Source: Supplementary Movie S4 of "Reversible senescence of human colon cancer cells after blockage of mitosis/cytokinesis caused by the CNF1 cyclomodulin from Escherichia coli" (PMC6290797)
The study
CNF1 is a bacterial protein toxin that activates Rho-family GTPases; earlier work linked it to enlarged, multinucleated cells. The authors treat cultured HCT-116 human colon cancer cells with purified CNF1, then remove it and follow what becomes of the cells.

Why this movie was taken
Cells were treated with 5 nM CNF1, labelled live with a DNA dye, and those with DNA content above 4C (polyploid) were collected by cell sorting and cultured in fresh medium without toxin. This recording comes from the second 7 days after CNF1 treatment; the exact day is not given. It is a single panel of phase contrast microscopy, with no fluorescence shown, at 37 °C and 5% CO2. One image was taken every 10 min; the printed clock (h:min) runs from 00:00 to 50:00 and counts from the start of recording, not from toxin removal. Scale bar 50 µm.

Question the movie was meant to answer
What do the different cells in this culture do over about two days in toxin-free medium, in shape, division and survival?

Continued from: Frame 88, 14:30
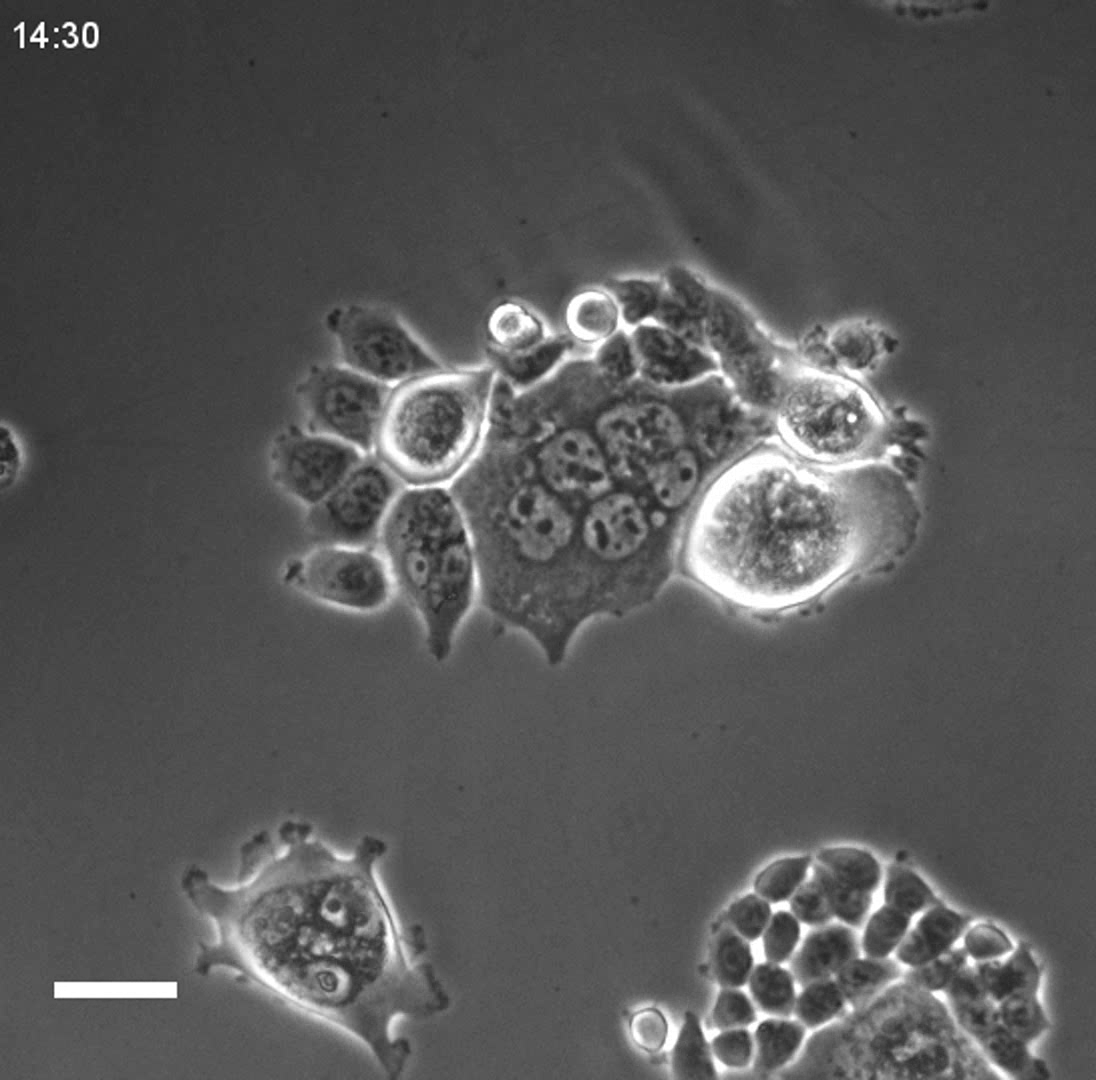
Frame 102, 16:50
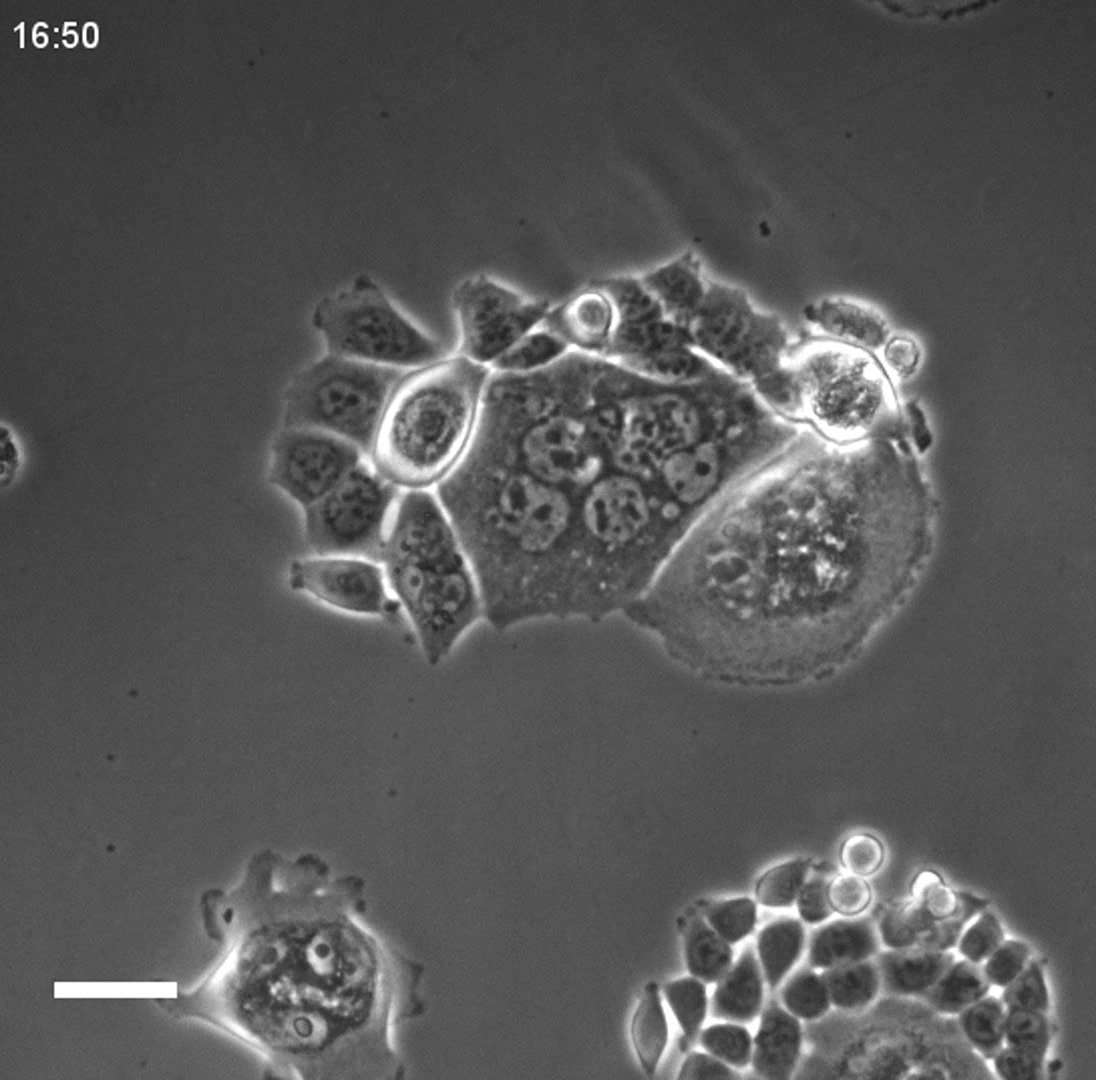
The granular multinucleate cell ends its contraction by spreading, not dividing. From about 15:20 it thins, and by 16:50 a broad, smooth-edged lamella has reclaimed ground along the five-nucleus giant, probably through branched-actin growth and new adhesions as cortical tension falls. No furrow forms, and vesicle-like nuclear outlines and the bright granules come back into view. A contraction and respreading cycle fits well, but a roughly three-hour mitosis ending in slippage is not excluded, since thickness hid its chromatin.

Small cells keep cleaving. One on the giant's upper edge pinches at 14:50 and is paired by 15:20, though only one round body remains obvious afterwards. In the second island another is round by 15:40 and paired by 16:00. The rounded cell beside that island re-flattens as one spindle-shaped cell, so loss of adhesion now looks likelier than division.

The upper large cell becomes more compact, perhaps entering mitosis or retracting under stress. The five-nucleus giant remains in apparent interphase, but a bright slit opens between two of its nuclei at about 15:40 and by 16:30 flanks a dark, lens-shaped body there, either a fold or a small neighbour pushing over, under or into the giant.

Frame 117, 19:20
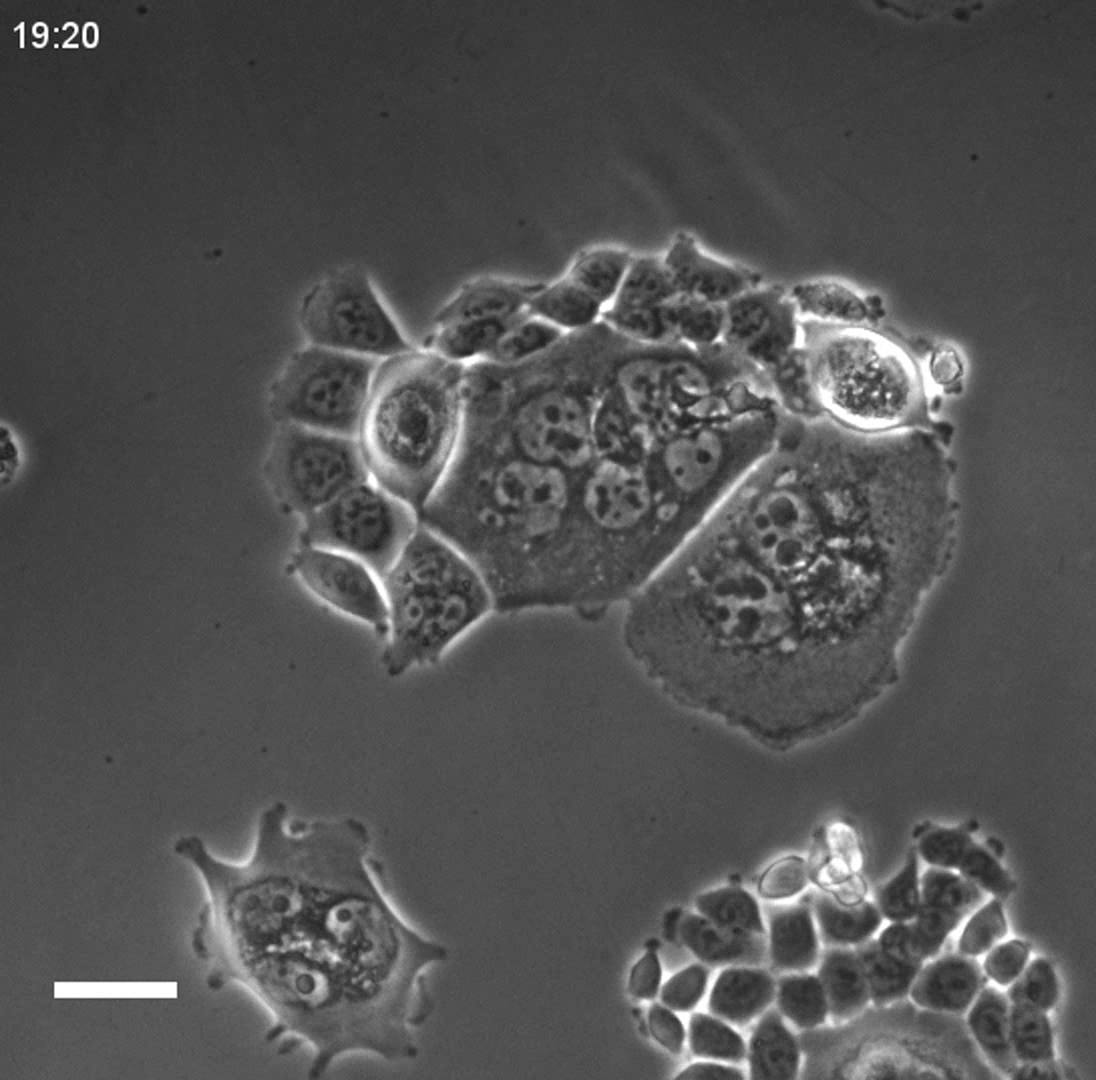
Small cells keep proliferating while the enlarged ones restore an interphase form. I need to correct my last reading of the spindle-shaped cell beside the second island: it rounds by 17:20, is paired by 18:00 and respreads as two cells by 19:20, so it does divide. At that island's top edge, two cells round by 17:00 have become about four bodies by 17:20. These stay bright and pile into a raised stack instead of flattening by 19:20, so they could be daughters slow to re-adhere in a crowded place or dying cells.

The granular multinucleate cell keeps spreading, and from about 18:30 two large, irregular nuclei with prominent nucleoli become clear while its granules gather beside them. Nuclear reassembly after mitotic slippage would look like this, but so would simple thinning after contraction. Either way, it has produced no daughters.

The five-nucleus giant keeps its nuclei. The dark, bright-edged body between them lengthens, and irregular pale spaces open at the giant's corner at about 19:10, perhaps vacuoles, membrane folds or gaps beside an intruding neighbour. The upper large cell stays rounded, without a furrow.

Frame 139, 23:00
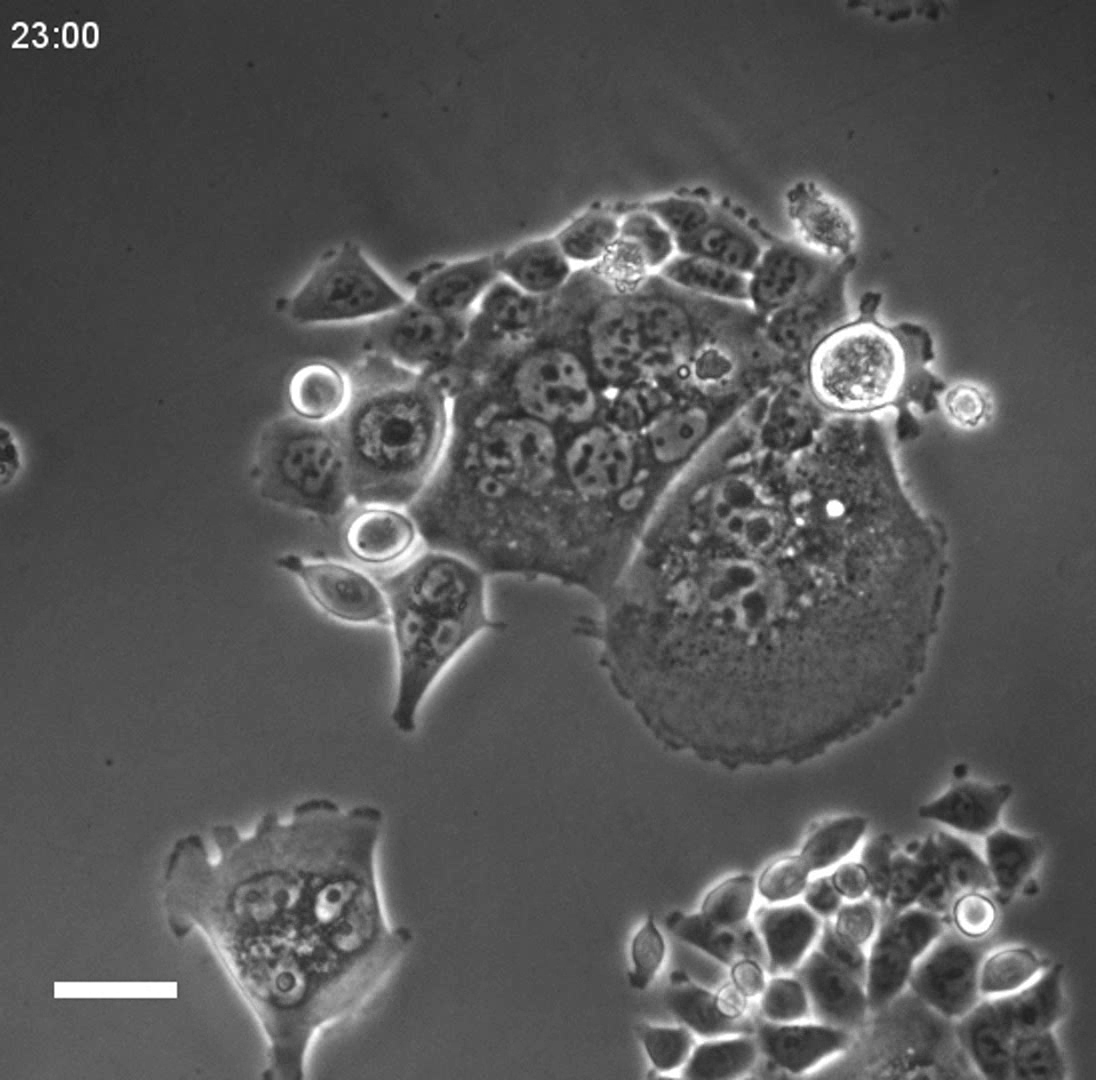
The enlarged cells are again remodelling without dividing. The upper large cell, partly rounded since about 16:50, abruptly becomes a sphere roughly 40 µm wide between 21:50 and 22:20, leaving dark adhesive remnants around it. This strengthens mitotic entry, with cortical actomyosin rounding the cell as adhesions release, but detachment under stress remains possible and there is no furrow.

The granular multinucleate cell's granules brighten by 20:30, then give way to a few round bodies and by 21:50 one dominant droplet, probably through fusion of vacuoles or lipid droplets. It keeps its nuclei and pushes its lamella away from the cluster, while a small cell seems to wedge in beside the five-nucleus giant. The giant's pale spaces shrink by about 20:30 to a dark, rimmed body about 10 µm wide that persists, more like a vacuole or captured material than a passing fold. Several small nucleus-like bodies now ring its five nuclei, perhaps micronuclei, which CNF1-treated HCT-116 cells can carry (PMC8621085).

Two small cells beside the mononucleate neighbour round by 23:00, probably for mitosis. A granular, shrunken body on the giant's upper edge is probably dying, whereas the bright stack in the second island separates and mostly flattens, so those cells survive. The isolated giant polarises, with a broad front and a narrow tail.

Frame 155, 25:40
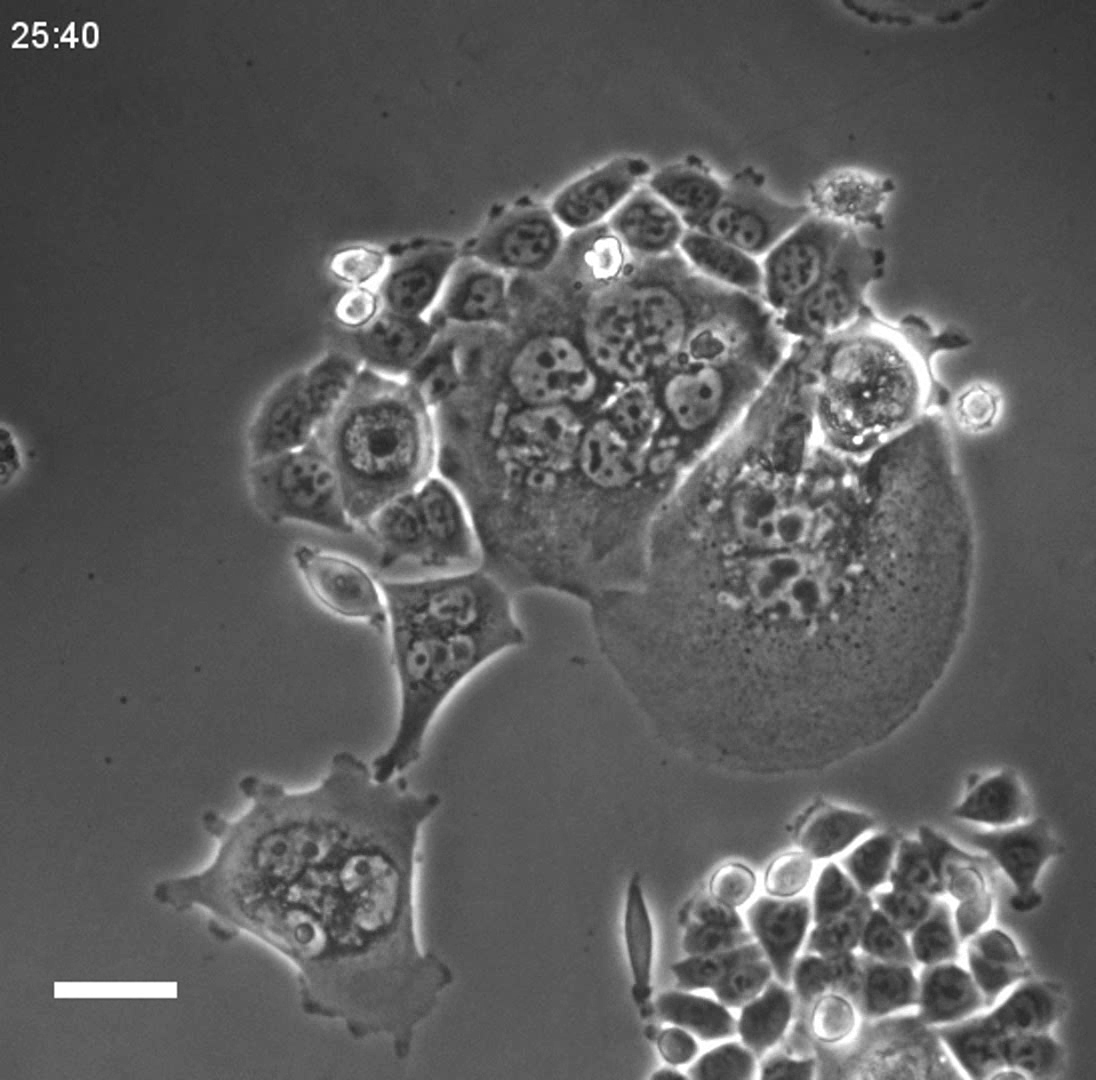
The small cells complete three clean-looking divisions while the large sphere stays rounded and undivided. Beside the mononucleate cell, the two rounded cells split by 23:30 and 23:50, confirming the mitoses I suspected. Their progeny flatten with distinct nuclei by 25:40, although the lower pair is too tightly packed to prove full separation. The triangular cell nearby is spread at 24:20, round by 24:50 and paired by 25:40. In the second island, two more rounded cells become pairs by 24:20.

The upper large cell has been a sphere for over three hours. From about 24:50 its lower border blurs into the granular multinucleate cell and coarse granules gather there, but it stays raised and refractile, without a visible furrow. Prolonged mitotic arrest fits, and so does stress, because its chromosomes are hidden.

The shrunken body on the giant's upper edge condenses into a lobed, refractile remnant, strengthening the case for death. The granular multinucleate cell loses its dominant droplet, while the isolated giant drops its narrow tail and spreads toward the elongated multinucleate cell, so its polarity was temporary. The five-nucleus giant remains in apparent interphase, with more of the small nucleus-like bodies around its main nuclei.

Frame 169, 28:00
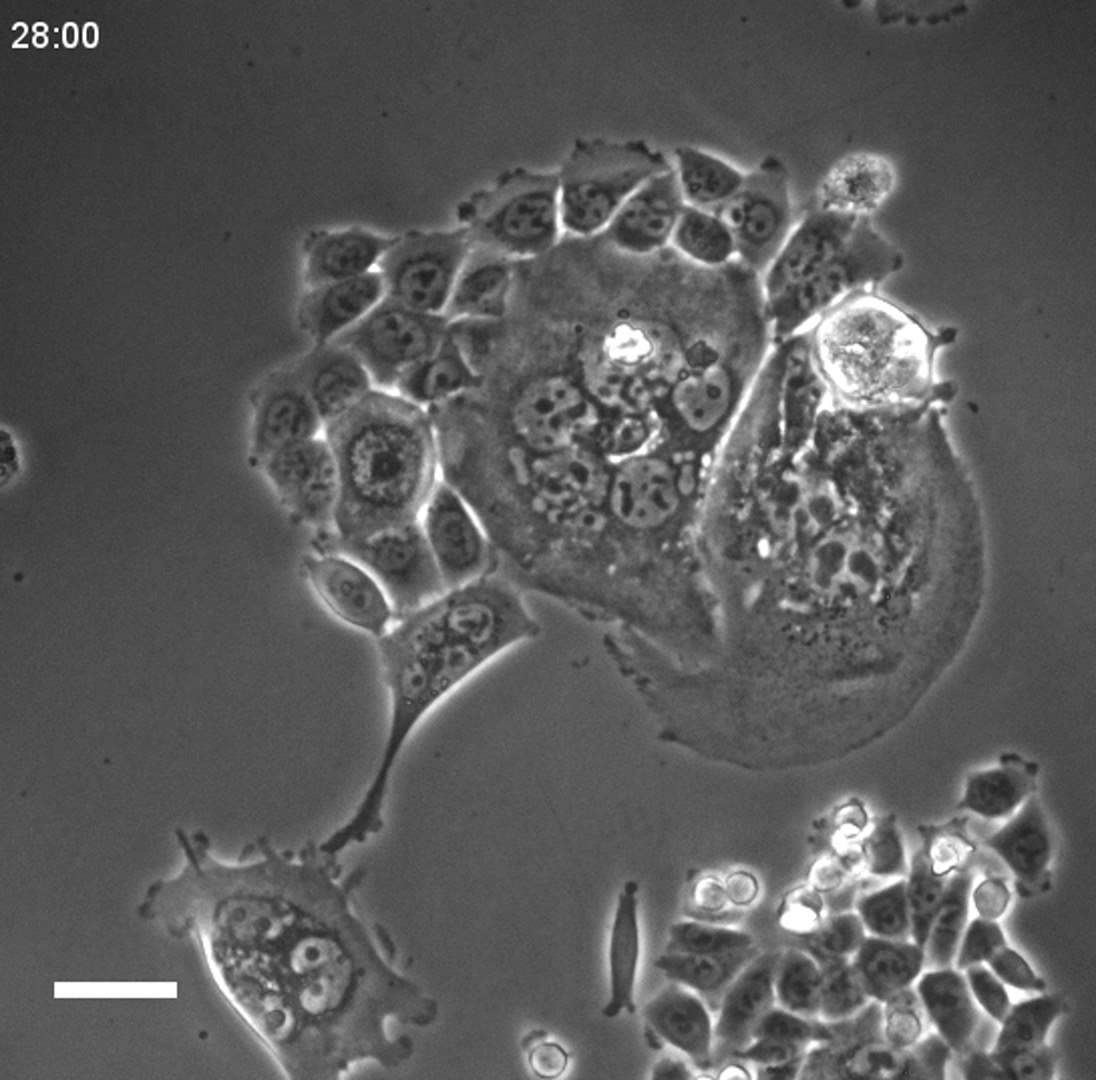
The enlarged cells now appear to gather up loose neighbours while the small ones keep dividing. The small refractile body beside the upper large cell touches it by 27:10 and lies within its outline by 27:40. Meanwhile the dead remnant travels about 35 µm inward across the five-nucleus giant, coming to lie over a nucleus. In two other epithelial cell lines CNF1 gives cells the ability to ingest beads and bacteria (PMC8621085), so engulfment is plausible; inward actin flow carrying surface-bound bodies would look the same. The upper large cell stays raised and is, if anything, more refractile by 28:00, which fits prolonged arrest or stress.

The five-nucleus giant pushes a pointed margin into the granular cell's territory, whose facing edge retracts and ruffles.

The triangular cell's progeny respread as two nucleated cells, confirming that division. A cell beside the mononucleate neighbour is round at 26:30 and cleaved by 26:50. The second island yields another pair by 27:40, but also irregular refractile bodies that may be dying.

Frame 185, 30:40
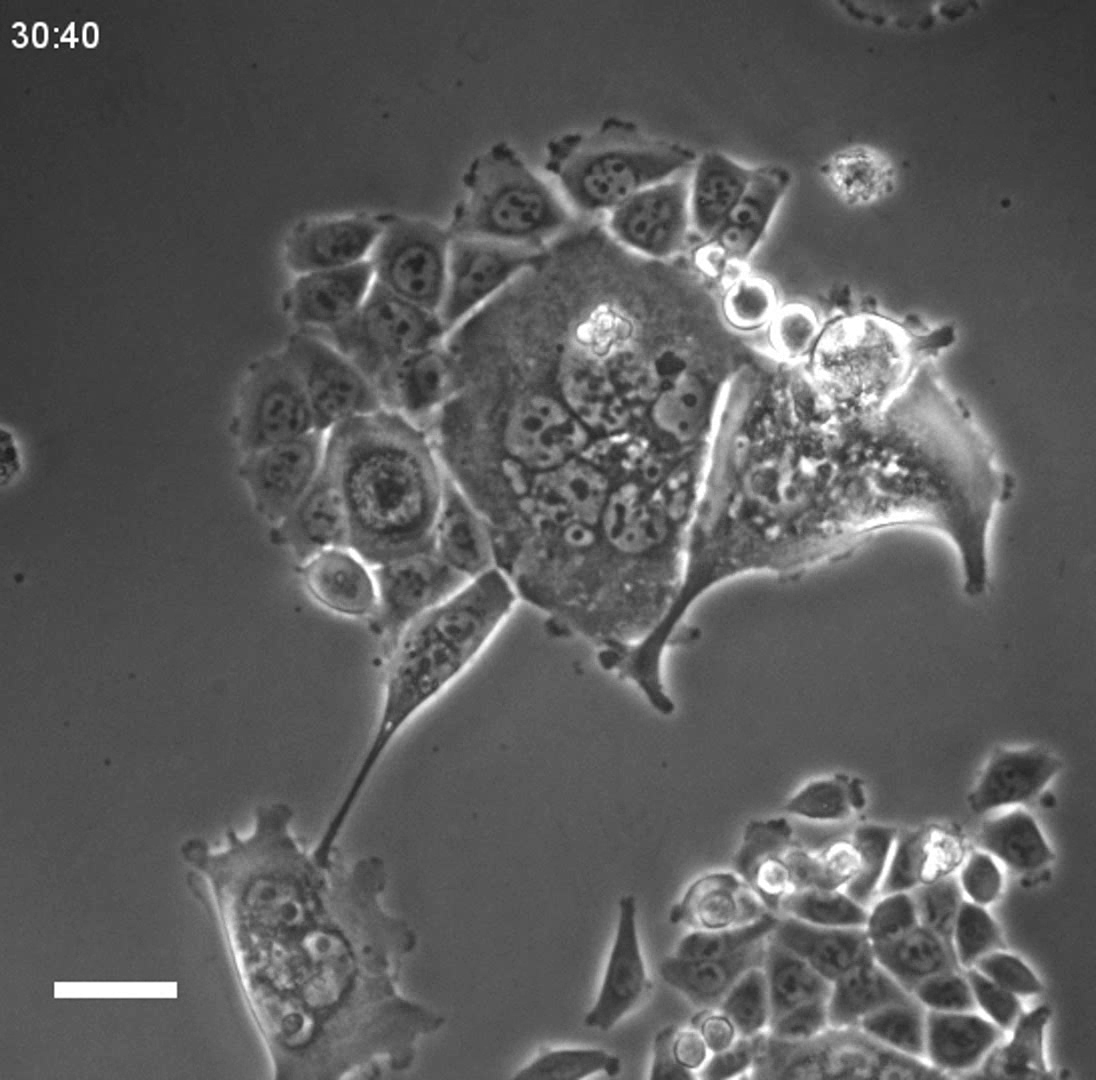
The granular multinucleate cell undergoes another large contraction, again without dividing. Its broad lamella holds until 28:50, begins to hollow out at about 29:10, and by 30:40 has collapsed into a concave edge strung between two narrow, anchored tails. Such an arc usually reflects Rho-driven actomyosin tension between surviving adhesions, here outweighing protrusion. The cell keeps both tails and its granular centre, so a cortical contraction cycle like the earlier one fits better than mitosis, although stress is possible.

The small cells between the two giants change just afterward. One on the five-nucleus giant's edge is round by 29:20, blebs at 30:30 and is two small, bright bodies at 30:40. That timing suits cleavage after about an hour of mitosis, but apoptotic fragmentation is not excluded until they flatten. The two beside it are still spread at 30:10 and round together by 30:40, either as synchronous mitoses or because tension broke their adhesions.

The second island yields another probable division, round at 29:50 and paired by 30:40, while a lone rounded cell respreads nearby. The five-nucleus giant keeps its nuclei and the remnant over them, and the upper large cell remains undivided.

